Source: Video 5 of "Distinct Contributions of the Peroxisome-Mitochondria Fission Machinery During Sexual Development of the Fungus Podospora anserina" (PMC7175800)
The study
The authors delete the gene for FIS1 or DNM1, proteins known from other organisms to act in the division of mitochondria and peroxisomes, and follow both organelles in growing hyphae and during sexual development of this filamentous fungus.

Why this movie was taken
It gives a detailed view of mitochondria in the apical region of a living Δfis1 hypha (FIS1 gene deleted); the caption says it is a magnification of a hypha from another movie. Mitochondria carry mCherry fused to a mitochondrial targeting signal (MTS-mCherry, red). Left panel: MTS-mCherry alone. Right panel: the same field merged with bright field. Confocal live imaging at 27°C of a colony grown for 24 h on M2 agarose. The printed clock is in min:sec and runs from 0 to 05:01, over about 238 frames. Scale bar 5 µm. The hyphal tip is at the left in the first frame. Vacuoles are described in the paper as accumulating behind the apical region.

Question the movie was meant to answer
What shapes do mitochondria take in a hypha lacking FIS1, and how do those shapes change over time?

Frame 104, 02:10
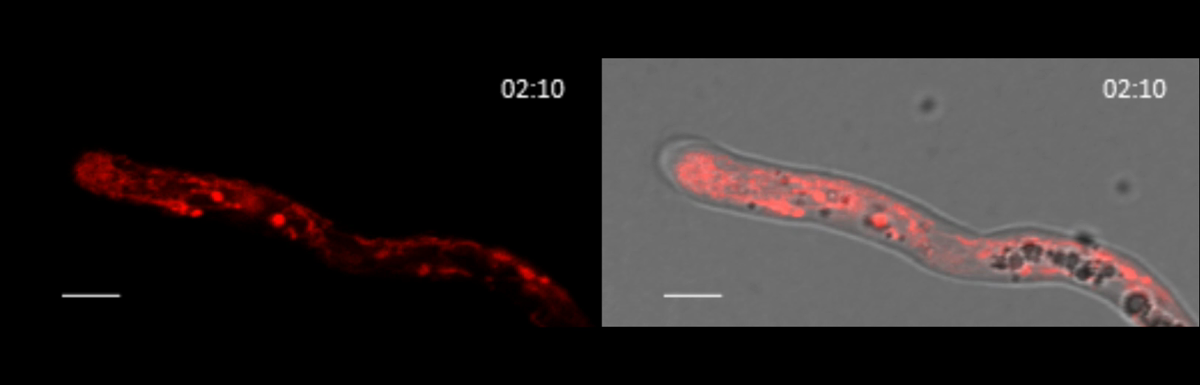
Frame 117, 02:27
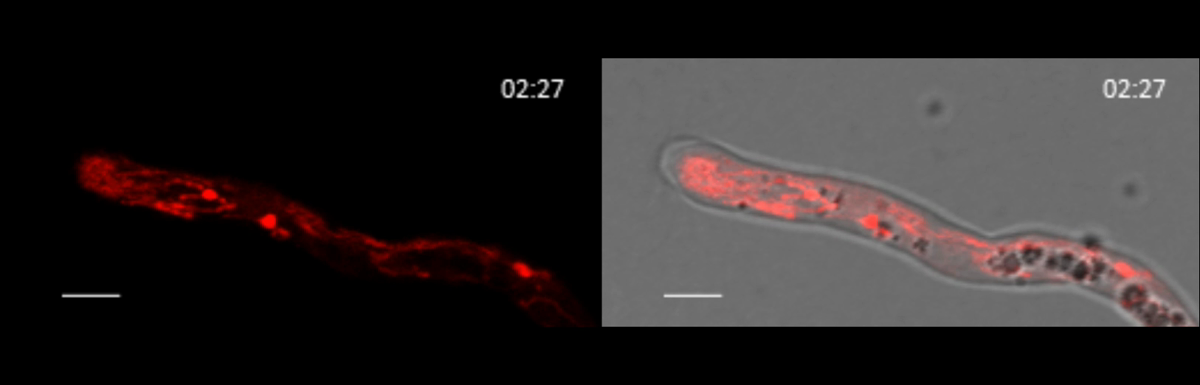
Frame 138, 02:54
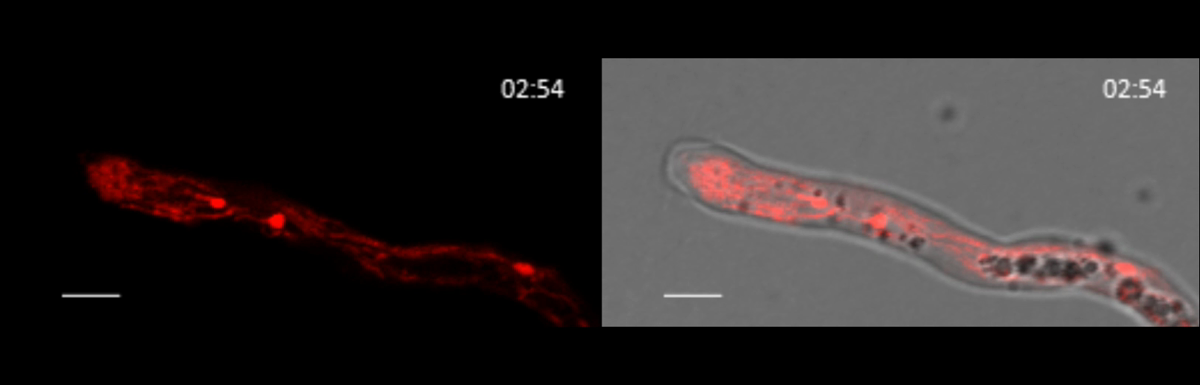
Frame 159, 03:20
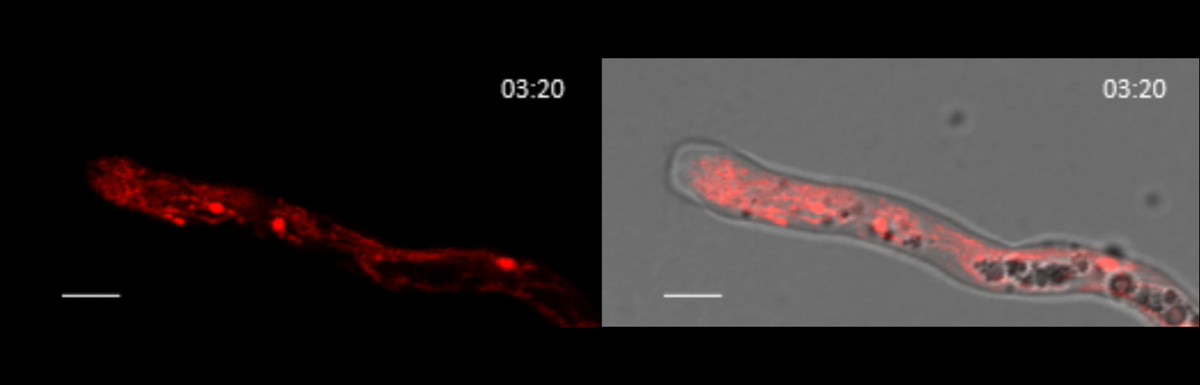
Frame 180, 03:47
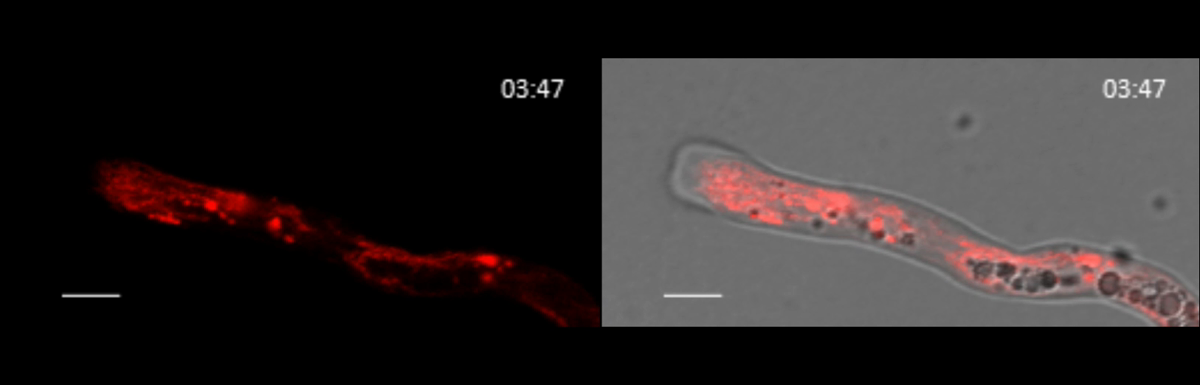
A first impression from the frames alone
The apical mitochondria seem to stall rather than retreat while the tip grows on, opening a clear zone before the fork. Frames: the clear zone widens from about 1.3 to 4 µm, beginning before the notch appears. Rough positions against fixed particles suggest the mesh front hardly advances from about 02:30 to 03:50 but never moves backward, while the wall keeps advancing. That argues against the active cytoplasmic withdrawal described for apical branching in Neurospora. Inference: mitochondria lose their coupling to the advancing tip, perhaps because tracks no longer converge there, and this may be an early sign of lost polarity. The apex also leaves focus, which could hide its front-most threads.

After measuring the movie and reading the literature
Clear cap grows in one slowing, forking tip
In one fungal tip that slowed, broadened and split in two, the visible edge of the mitochondria lagged behind the wall without a measurable backward jerk, but the mitochondria behind that edge kept moving forward, the edge faded, and an unforked wild-type tip briefly shows a midline gap as deep.

A growing hypha carries its mitochondria close behind the tip, leaving a small clear cap. In this Δfis1 hypha the tip forks, and the first reader proposed that the mitochondria stalled, without retreating, before the fork. It is one event: 0 of 5 other movies gives an independent forking tip with labelled mitochondria, and Movie 4 is the same recording.

Two required tests cannot be run: there is no z-stack to show whether threads lie at another depth, and no cytoskeletal or Spitzenkörper label to test a cause. A third test came out partly against the claim. After about 200 s, the texture within 4 µm behind the front moves forward at 0.8-2.6 µm/min, as fast as or faster than the wall. The edge itself lags, but the front 3 µm is fading from 94 to 51 grey levels while the region behind brightens. So the late lag is not a clean stall; threads may be thinning out, or leaving the plane.

What holds is narrower. Registered to two particles that agree within a pixel, the wall slows from 2.4 to about 0.8 µm/min, and the gap grows from 1.25 µm at 121 s to 2.1 at 203 s and 3.0 at 297 s, with 3.8-5.7 µm facing the lobes. Gap growth starts about two minutes before the midline notch (241-260 s), alongside slowing and broadening. Between 130 and 200 s the mesh does advance more slowly than the wall in most settings, which yields about half a micrometre.

Frame-to-frame motion never exceeds 0.05 µm backward after frame 75, and the measurement recovers an artificial 0.5 µm retraction. One of twelve longer-lag settings disagrees (-2.16 µm/min at 175-200 s), and the brightest edge steps back as it dims.

The gap is not specific to forking: a straight wild-type tip ranges from 1.3 to 3.4 µm, this hypha had 2.3 µm at 41 s, and Fig. 1 shows caps of a few micrometres in unforked tips.

The best reading is ordinary apical branching with an enlarging cap, plus late fading or depth. PMC6613077 summarises the nearest sequence in Neurospora: contraction, Spitzenkörper loss, slower isotropic growth and a fork. The only addition here is the position of the mitochondrial edge in one fork. The source does not discuss the fork; its Supplementary Fig. 5 shows mitochondria in both arms of finished forks. Lost coupling, and any role for FIS1, remain untested.

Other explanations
1. Focus/depth or thinning of the front as main cause of the late gap. For: texture advances as fast as the wall after 200 s while the edge does not; local dimming 94 to 51 with subapical brightening; softer late bright-field edge; clipped black. Against: gap growth begins at 130-203 s, when front brightness changes little (94 to 84), at all thresholds; relative texture contrast does not fall late (0.16 to 0.24), which argues against simple blur. A z-stack is needed and does not exist. About 25%.
2. Normal fluctuation. For: wild type 1.3-3.4 µm, and this hypha 2.3 µm at 41 s. Against: sustained rise for nearly 3 min; lobes reach 3.8-5.7 µm. About 10%.
3. Specific mitochondrial uncoupling (first reader). Against: the mesh still moves forward after 200 s and deeper organelles at about 1-4 µm/min; tracks not imaged. About 5%.
4. Active cytoplasmic withdrawal. Against: no frame-to-frame retraction with a working positive control; one conflicting lag-8 reading. A sub-frame recovered contraction, or one in another plane, is not excluded. Under 5% within what this movie can resolve.

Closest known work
PMC6613077 (opened, passages) is nearest: for Neurospora on agar it summarises cytoplasmic contraction, Spitzenkörper retraction 12 s later and loss after another 47 s, slower isotropic growth, then two new Spitzenkörper; at obstacles microtubules temporarily recede from the apex. Same: slowing, rounding, forking. Differs: species, marker, and no contraction measured here. The primary agar study it cites (its ref. 70) was not found in search. Left as new: only the mitochondrial edge position during one fork.
PMC5133687 (opened, passages): microtubules rearrange around a retracted Spitzenkörper when growth pauses.
PMC12427119 (opened, passages): P. anserina mitochondria accumulate in the first ~10 µm, needing MDM10; no forking in passages read.
PMC9296542, PMC10213032 (search abstracts only): P. anserina branching at network scale.

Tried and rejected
Contrast thresholds for the tip failed before about 60 s; replaced by an edge tracker. One particle seed locked on the frame border. In the lane analysis the ±3 µm lanes and several wall values (131 s; midline at 297 s) are tracking failures and unused. My first reading, that the front nearly stalls from 165 s to the end, was dropped after checks. The time-reversed flow test gave -2.5 and -0.9 against +2.1 and +1.5 µm/min forward: right sign, but late flow rates are uncertain by about half. Movie 4's lower hypha is too coarse and leaves the field; Movies 2 and 6 show the tip only at the start. Movie 1 was not drift-registered; this affects its speed, not its gap.

